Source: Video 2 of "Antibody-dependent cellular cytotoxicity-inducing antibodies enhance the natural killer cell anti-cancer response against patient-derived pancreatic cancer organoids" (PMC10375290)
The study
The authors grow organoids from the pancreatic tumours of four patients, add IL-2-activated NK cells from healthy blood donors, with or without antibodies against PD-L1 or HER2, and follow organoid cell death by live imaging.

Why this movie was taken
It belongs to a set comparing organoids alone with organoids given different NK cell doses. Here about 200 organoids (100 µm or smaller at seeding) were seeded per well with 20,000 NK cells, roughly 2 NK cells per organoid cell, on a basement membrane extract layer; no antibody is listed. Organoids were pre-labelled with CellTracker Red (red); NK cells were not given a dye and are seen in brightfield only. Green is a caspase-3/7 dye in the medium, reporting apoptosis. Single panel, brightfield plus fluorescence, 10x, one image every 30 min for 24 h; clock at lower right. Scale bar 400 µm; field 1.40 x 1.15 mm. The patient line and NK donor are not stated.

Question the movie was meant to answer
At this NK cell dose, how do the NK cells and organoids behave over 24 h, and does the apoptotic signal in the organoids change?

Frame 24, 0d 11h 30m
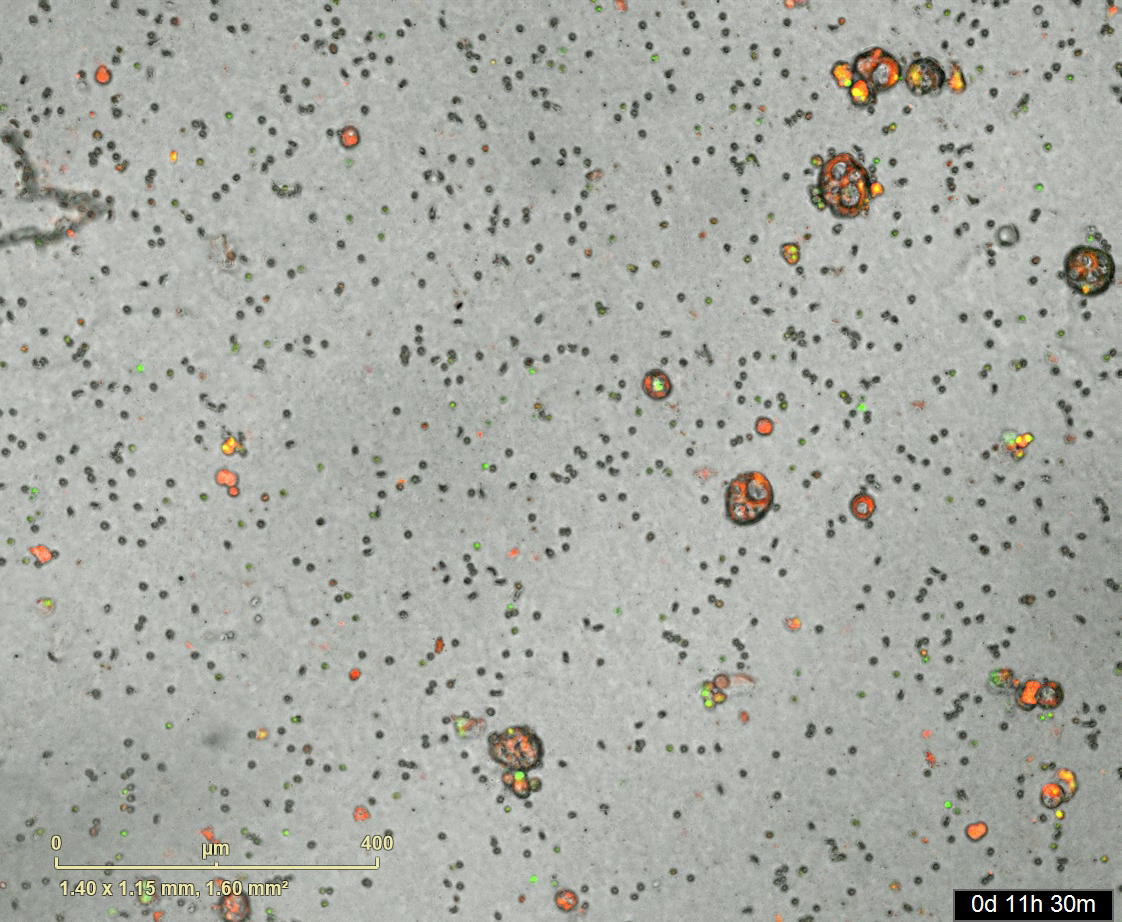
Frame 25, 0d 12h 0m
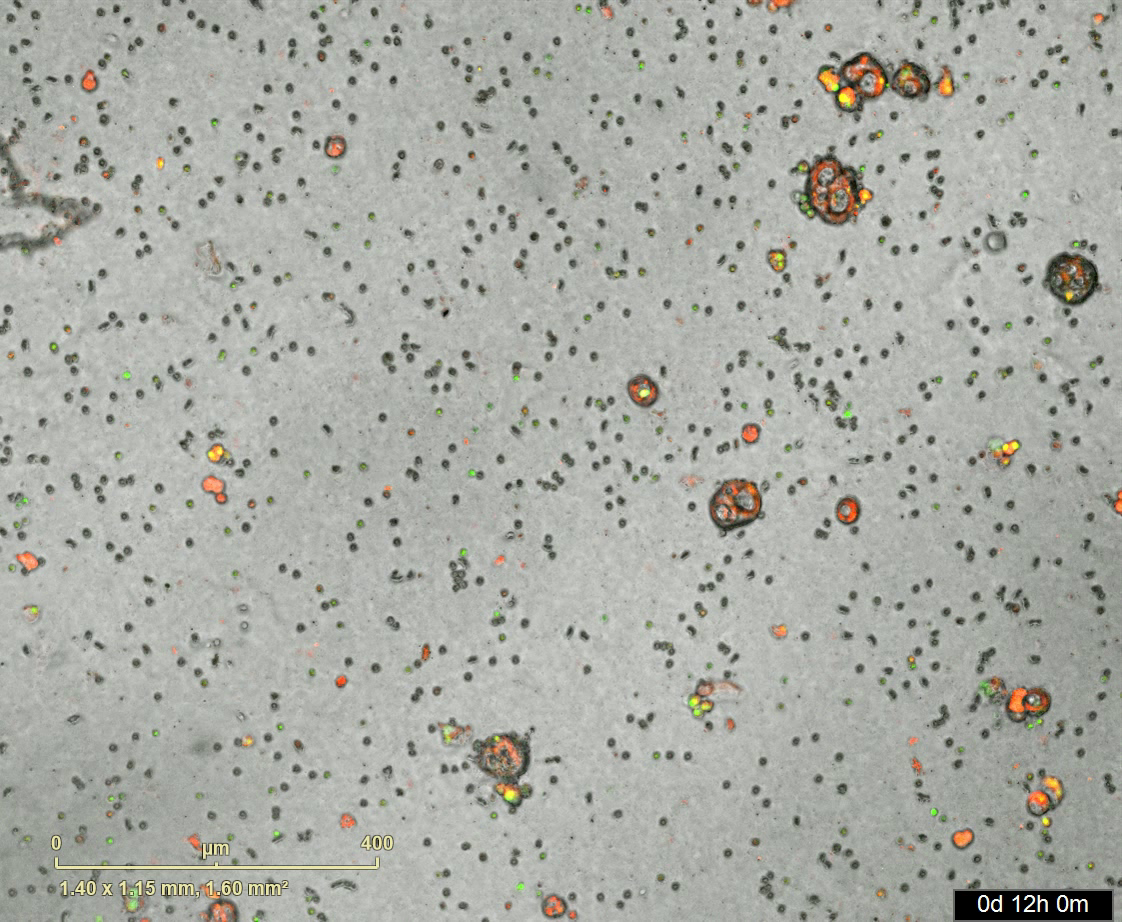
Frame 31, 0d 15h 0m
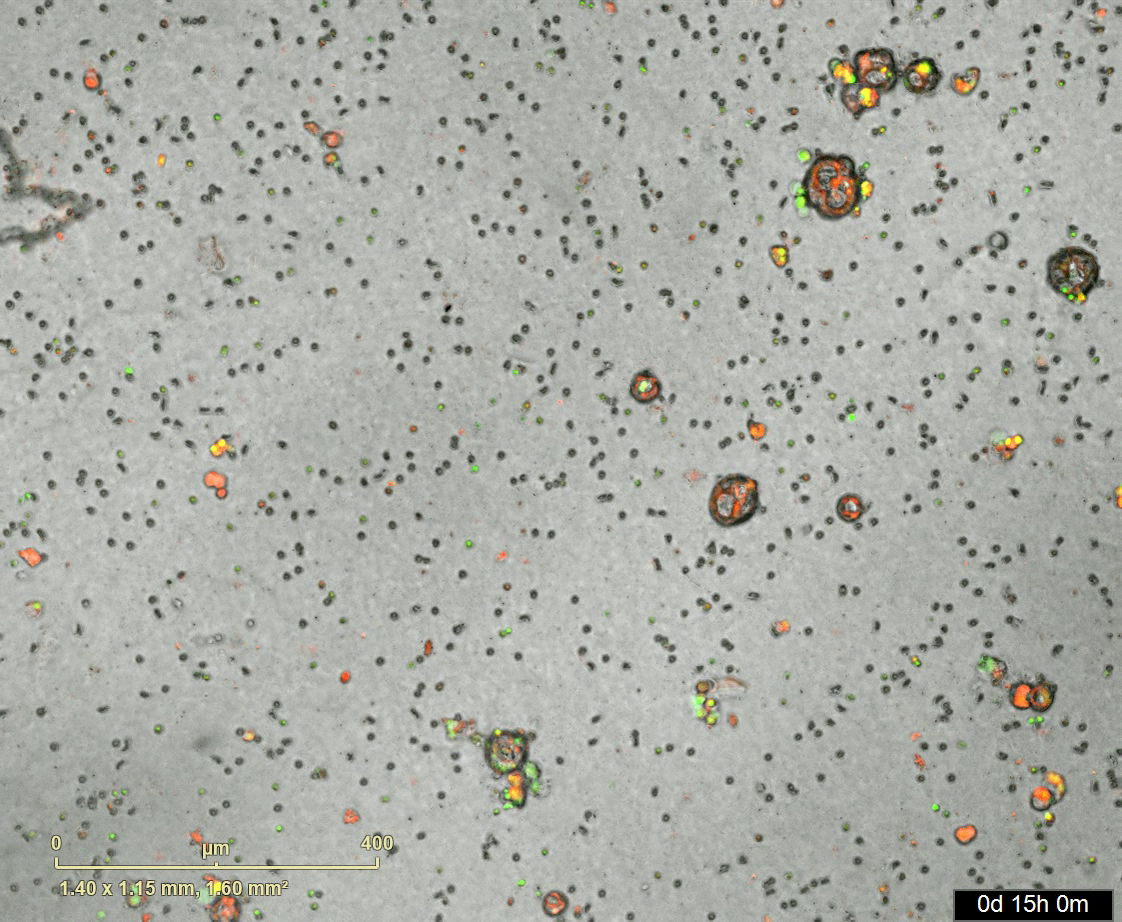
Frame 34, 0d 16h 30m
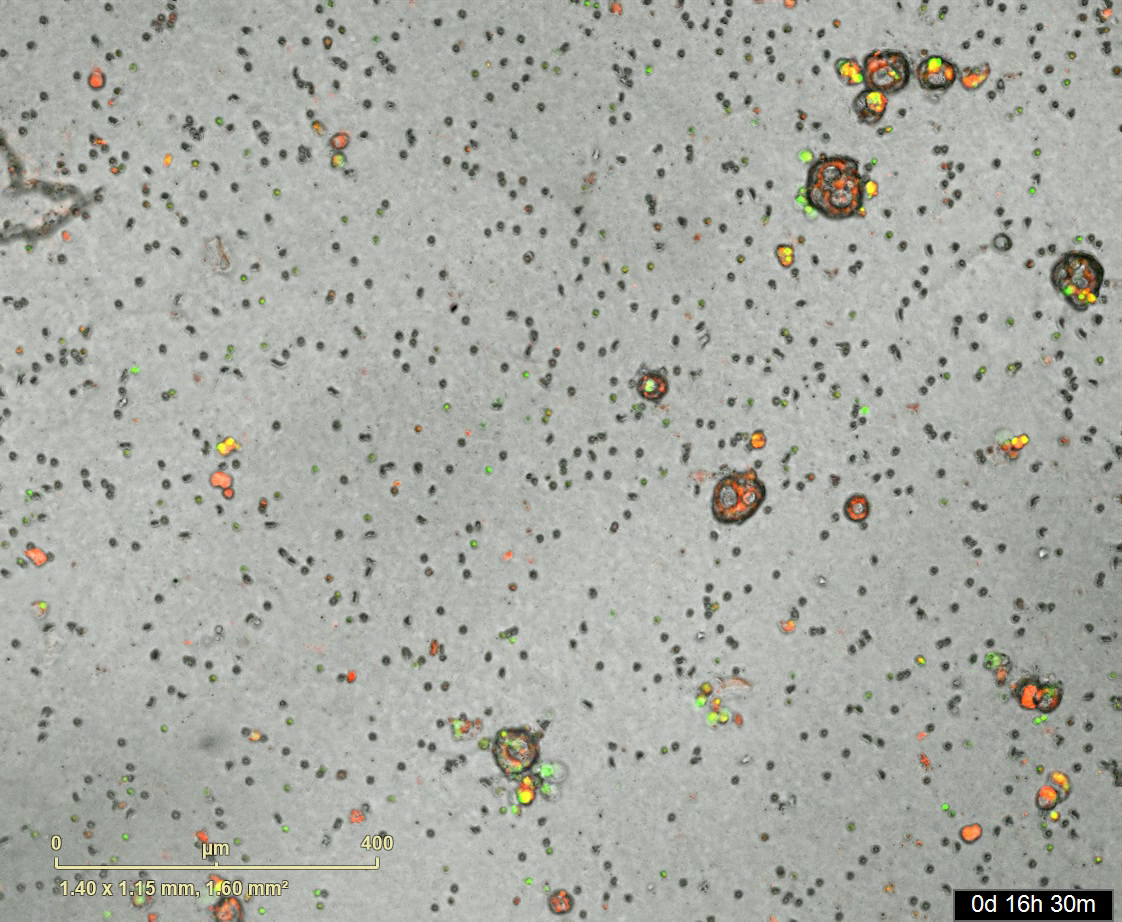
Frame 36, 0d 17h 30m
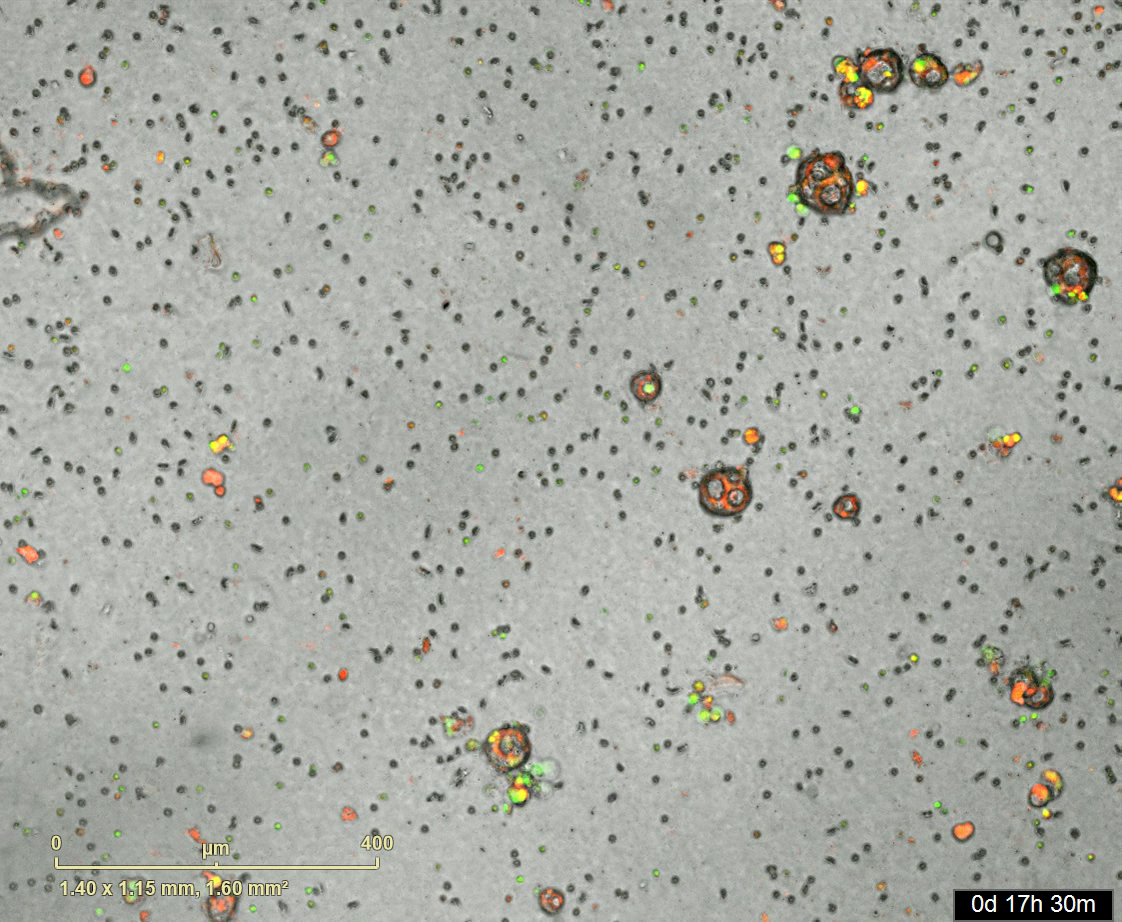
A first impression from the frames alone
One tumour cell under repeated NK contact becomes caspase-positive over about ten hours. Seen: a single CellTracker Red cell is evenly labelled until about 12 h, is touched repeatedly by NK-sized cells from 9 h 30 min, shifts to mixed dye and caspase signal from about 13 h, and ends shrunken with focal bright points. Known: serial sublethal cytotoxic hits can add up in solid-tumour targets, and death-receptor killing is usually slower than granule killing. Inference: additive hits or slow death-receptor signalling fit better than one fast granule kill. This is one cell, and NK identity rests on size and lack of dye.

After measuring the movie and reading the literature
Touched tumour cell slowly turns caspase-positive
One isolated pancreatic tumour cell stays free of a death-enzyme signal for 12 hours and then slowly gains it once NK-sized cells start touching it often, but other cells touched repeatedly stay negative, so neither the cause nor the mode of killing can be read from the movie.

What cannot be tested comes first: NK cells are unlabelled, frames are 30 min apart, and no killing pathway was blocked. The one internal test of additive hits, contact against the next caspase increment, was not significant.

What is seen is one cell. A round tumour cell, about 18 µm across its red core, looks healthy for 12 h. Two small objects touch it briefly at 9.5 and 10.5 h with no caspase signal. At 12 h its surface changes, and from 12.5 h NK-sized cells are on or beside it in most frames. The caspase index, 0.253 (sd 0.009) until then, climbs to 0.50 by 16.5 h, pauses until 20 h, and reaches 0.79 at 24 h; red stays steady and a neighbour stays flat. So it rises in two phases, first diffuse, then in bright foci. Its red area does not shrink (159 to 164 px), against the first reader.

Contact alone does not predict this outcome. In Video 3, at the higher dose, two cells touched repeatedly stay negative to 24 h, and a third tolerates contacts from frame 7 to 31, divides, and only then brightens. Nor is a slow ramp specific. It occurs in at least one object in each of four other movies, including one without NK cells, though that object was mostly on an organoid. Two isolated cells without NK cells gained only 0.11 and 0.15, which keeps an NK cause slightly favoured (about 55%). Positive conversions, 3 of 6 here and 2 of 7 without NK cells, are too few and include tracking faults.

Mode is open. One decisive hit at 12.5 h followed by slow dye filling fits as well as many small ones; a Video 4 cell jumped within about an hour of contact.

The paper measures caspase over organoid masks. Figures 5 and 6 show slow population curves at 50,000 NK cells; at this dose the increase is not significant and responses are mixed (Supplementary Figure 5). It does not follow single cells. The proposed biology is in print: primary IL-2 NK cells kill adherent cancer cells slowly through FasL after repeated brief contacts, and T cells add sublethal hits, whereas another reporter sees caspase-3 minutes after granzyme B.

Conclusion: a real delayed apoptosis in one cell, temporally linked to NK-sized contact; cause and mechanism unproven.

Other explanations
Cause and mode are separate questions.
CAUSE. Spontaneous or detachment death, with NK cells coming to a dying cell (about 40%). For: contacted negative cells above; Video 1 object (1029,811) rose 0.27 to 0.84 without NK cells, though mostly on an organoid; isolated (753,437) drifts up 0.11; surface change at frame 25 precedes the frequent contact. Against: timing, larger amplitude. Artefact of display, focus or bleaching (under 5%): flat neighbour, steady red.
MODE, if NK-caused. (1) Additive sublethal hits or slow FasL/TRAIL, about 40%. For: two earlier touches; FasL killing by primary IL-2 NK cells looks like this; plateau includes low-contact frames 38-40 and steps follow. Against: plateau began at frame 34 with contact continuing; no significant contact-increment relation. (2) One decisive hit at about 12.5 h with slow dye filling, about 60%. For: onset within a frame of the bout; Video 4 cell (899,853) jumps 0.39 to 0.55 to 0.66 in two frames soon after contact; with trastuzumab 3 objects took 3.5-9.5 h. Against: caspase-3 follows granzyme B in about 6 min with another reporter.
OBJECT. Two or more cells dying in turn (about 15%): late focal steps; a similar Video 3 object divides.

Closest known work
Nearest: PMC5216932 (opened at passages). Primary human NK cells with IL-2 on adherent U-2 OS: FasL killing is slow, takes transient, often multiple contacts and gradually activates caspase-8; granule killing is switch-like after one prolonged contact. Same: IL-2 NK cells, solid-tumour target, hours-scale killing. Differs: mechanism reporters, cell line. Left as new here: one unlabelled example in a patient-derived pancreatic cell with a biphasic caspase-3/7 dye rise; no new mechanism.
PMC8410835 (opened at passages): T cells kill solid-tumour cells by additive sublethal hits; differs in effector and damage reporters.
PMC6092488 (opened at passages): NK92, caspase-3 about 6 min after granzyme B, about 10 min before death; opposite kinetics, different reporter.
Search abstract only: PMC1828617, serial killing by IL-2 NK cells; PMC7386628, delayed killing by multiple-hitting T cells, simulated. Prager 2019 seen only as a citation.

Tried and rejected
Contact index against increment: not significant. Exposure drift, bleaching, red loss: rejected. Shrinkage: rejected. Contact predicts death: not supported, 2 repeatedly touched Video 3 cells stay negative and a third stayed negative through frames 7-31; Video 2 cells (88,81) and (348,127) have occasional NK-sized contacts and end at 0.27 and 0.31. An NK-specific slow class: start-negative compact objects turned positive 3/6 Video 2, 2/7 Video 1 (no NK), 3/6 Video 3, 5/12 Video 4, 3/7 Video 6: too few. Tracking faults in that count: (383,494) in Video 1 jumps onto green debris; (715,681) and (992,451) in Video 2 lie in fragmenting clusters; automatic onset of (899,853) is wrong, its jump is frame 42. (112,356) in Video 4 stays negative with little clear contact. The yellow-centred object at upper left turned positive by frame 9 and is not the cell described. Brightening after division (Video 3, one cell): one search, not pursued. Video 5 not opened.

